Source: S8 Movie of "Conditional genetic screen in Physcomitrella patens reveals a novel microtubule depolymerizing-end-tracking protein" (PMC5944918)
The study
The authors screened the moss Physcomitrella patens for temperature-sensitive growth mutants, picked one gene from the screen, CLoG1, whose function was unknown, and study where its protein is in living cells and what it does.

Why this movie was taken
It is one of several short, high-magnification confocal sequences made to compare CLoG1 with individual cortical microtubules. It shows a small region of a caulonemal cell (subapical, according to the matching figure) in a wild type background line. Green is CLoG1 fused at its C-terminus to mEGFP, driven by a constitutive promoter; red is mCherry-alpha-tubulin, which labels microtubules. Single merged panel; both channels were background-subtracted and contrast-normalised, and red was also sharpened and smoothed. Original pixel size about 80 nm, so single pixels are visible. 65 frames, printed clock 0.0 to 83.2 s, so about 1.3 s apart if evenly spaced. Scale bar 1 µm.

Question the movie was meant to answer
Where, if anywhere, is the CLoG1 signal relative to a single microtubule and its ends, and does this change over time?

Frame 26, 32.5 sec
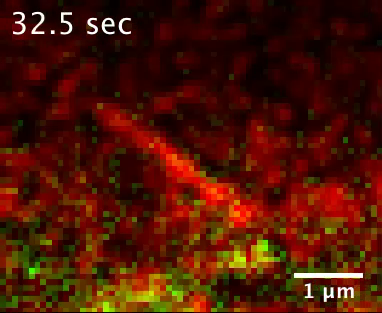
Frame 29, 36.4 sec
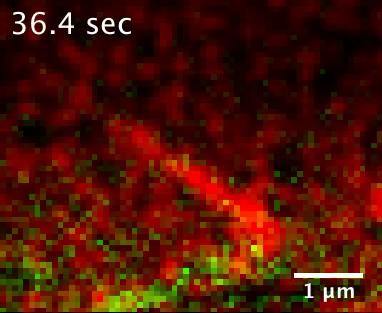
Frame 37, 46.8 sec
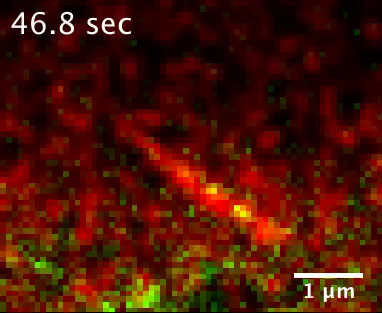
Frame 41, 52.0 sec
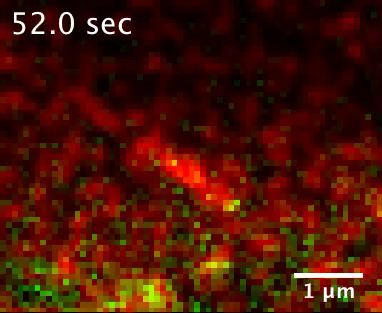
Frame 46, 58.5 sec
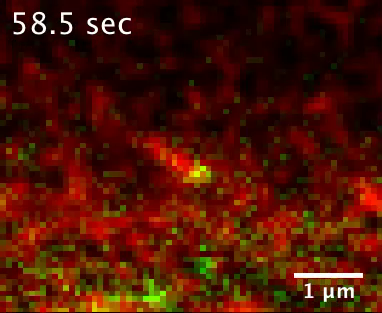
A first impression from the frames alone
The tip spot begins as a CLoG1 patch already on the lattice before shrinkage. Seen: a CLoG1 point at nearly the same lattice site at 44.2 and 46.8 s (faint at 45.5 s) is still there at 49.4 s, when the retreating end has come within about 0.25 µm of it. It is at the edge by 50.7 to 52.0 s and then begins to move. Inference: an immobile lattice patch changes into a moving tip spot when the end arrives. This suggests capture of pre-bound protein, unlike trackers that reload only from solution. A lattice defect or GDP-rich stretch could have held the first patch. The signal is only a few pixels.

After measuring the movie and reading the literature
Shrinking microtubule end meets a waiting CLoG1 patch
On one microtubule in one moss cell, a spot of CLoG1 protein stayed still on the side of the microtubule for about nine seconds until the shrinking end reached it, and the spot that then rode the end started at that place; whether it was the same protein is untested.

The test that would decide this, marking patch molecules and following them through catastrophe, cannot be done on these movies, and two catastrophe movies give no chance rate. What can be shown is where and when the signal sits. It is clean in one of the two.

In S8, CLoG1 stays at one site on the microtubule (s=36-38) as the brightest green in 7 of 8 frames from 33 to 40, then bends without a visible gap into the line of the retreating tip. Random shifts along the lattice rarely match it (p=5e-5, window chosen after viewing). The site is near background before the microtubule grows over it and after the end passes, so it is not a fixed spot.

The reader's timing needs correction. The end is already drawing back by frame 34, while the patch waits 0.6-0.9 µm behind it until frame 38. The tip carried weak signal at frames 32 and 34, lost it in frames 36-38, and gained its lasting spot at the patch, moving at about 5.6 µm/min by the printed clock. The figure labels seem to use frame numbers as seconds, so speed is uncertain.

Some measurements go against capture. Spot sums are similar before and after the meeting (316 and 326), but single frames run from 111 to 600. Stationary signals as bright occur beside this microtubule at other times, on the side of a CLoG1-rich bundle. In S9 there is a patch behind the end (p=1e-4), but it had shifted outward, green near it fell as the end arrived, and the tip then became brighter than the patch. That suggests added protein. S9 is compatible by eye, not a clean repeat.

Chance meeting with fresh binding is as likely as pickup, since CLoG1 is punctate. A second overlapping microtubule also remains possible: growth sped up near the site, and red dips just inside it in frames 35-37, though frames 31-34 show no step.

The paper reports puncta and tip association after catastrophe and plots this microtubule in Fig 8B, but the passages read do not describe the handover. Lattice-bound Ndc80 that starts moving when a shortening end arrives is known in vitro. What is left is one sequence of this kind for a plant protein in a living cell. Cause and any lattice defect are untested.

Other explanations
1. Chance meeting on a punctate lattice, with tip protein newly bound or exchanging with solution (about 40%). For: CLoG1 is punctate; stationary bright signal is also found beside this microtubule at other times; tip signal fluctuates, and in S9 dips at the meeting and then grows; weak early tip signal in S8. Against: no visible gap between patch and tip spot in S8; end unmarked in frames 36-38.
2. The patch marks the end of a second, overlapping microtubule (about 20%). For: the red end grows at about 0.8 px/frame to s39 by frame 27 and then faster to s47 by frame 30, near the patch site; in frames 35-37 red dips at s34-36 (84, 93) and rises again at s38 (124). Against: in frames 31-34 red declines gradually past the site with no step. Not excluded.
3. Noise, drift or fixed background spot (under 5%). Against: dark before and after, shift null p=5e-5; no repeated frames. A small background of about 10 at s38 is present in frames without the patch.

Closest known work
Nearest: PMC6927755 (opened, passages). Trivalent Ndc80 binds the microtubule lattice for minutes and follows shortening ends; they plot the fraction of trimers that initiate movement upon encounter with a depolymerizing end. Same: lattice-bound particle set in motion by an arriving end. Differs: purified human kinetochore protein, marked particles, in vitro, counted. Left as new: one such sequence for a plant protein in a living cell, with molecular capture unproved.
PMC5940359 (opened, passages): NDC80 oligomers on the lattice and at the shortening end in vitro; same kind.
PMC4821239 (opened, passages): background on Dam1 rings that track depolymerizing ends and on lattice diffusion.
PMC5944918 (source, opened): CLoG1 puncta and tip tracking, not the handover.
Searches of titles and abstracts returned no plant paper on this.

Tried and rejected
Fixed background spot: rejected. Crossing of the lower bundle at the site: not supported, the bundle lies well below s=37 in the average images. Repeated frames or a large brightness change: none seen. Steady collection of all lattice CLoG1 in S8: not supported, spot sum does not climb steadily. The automatic red-end fit fails in S8 frames 41-44, 51 and 53, and in S9 around frames 57-60. Not possible here: marked-molecule test, rate against chance.

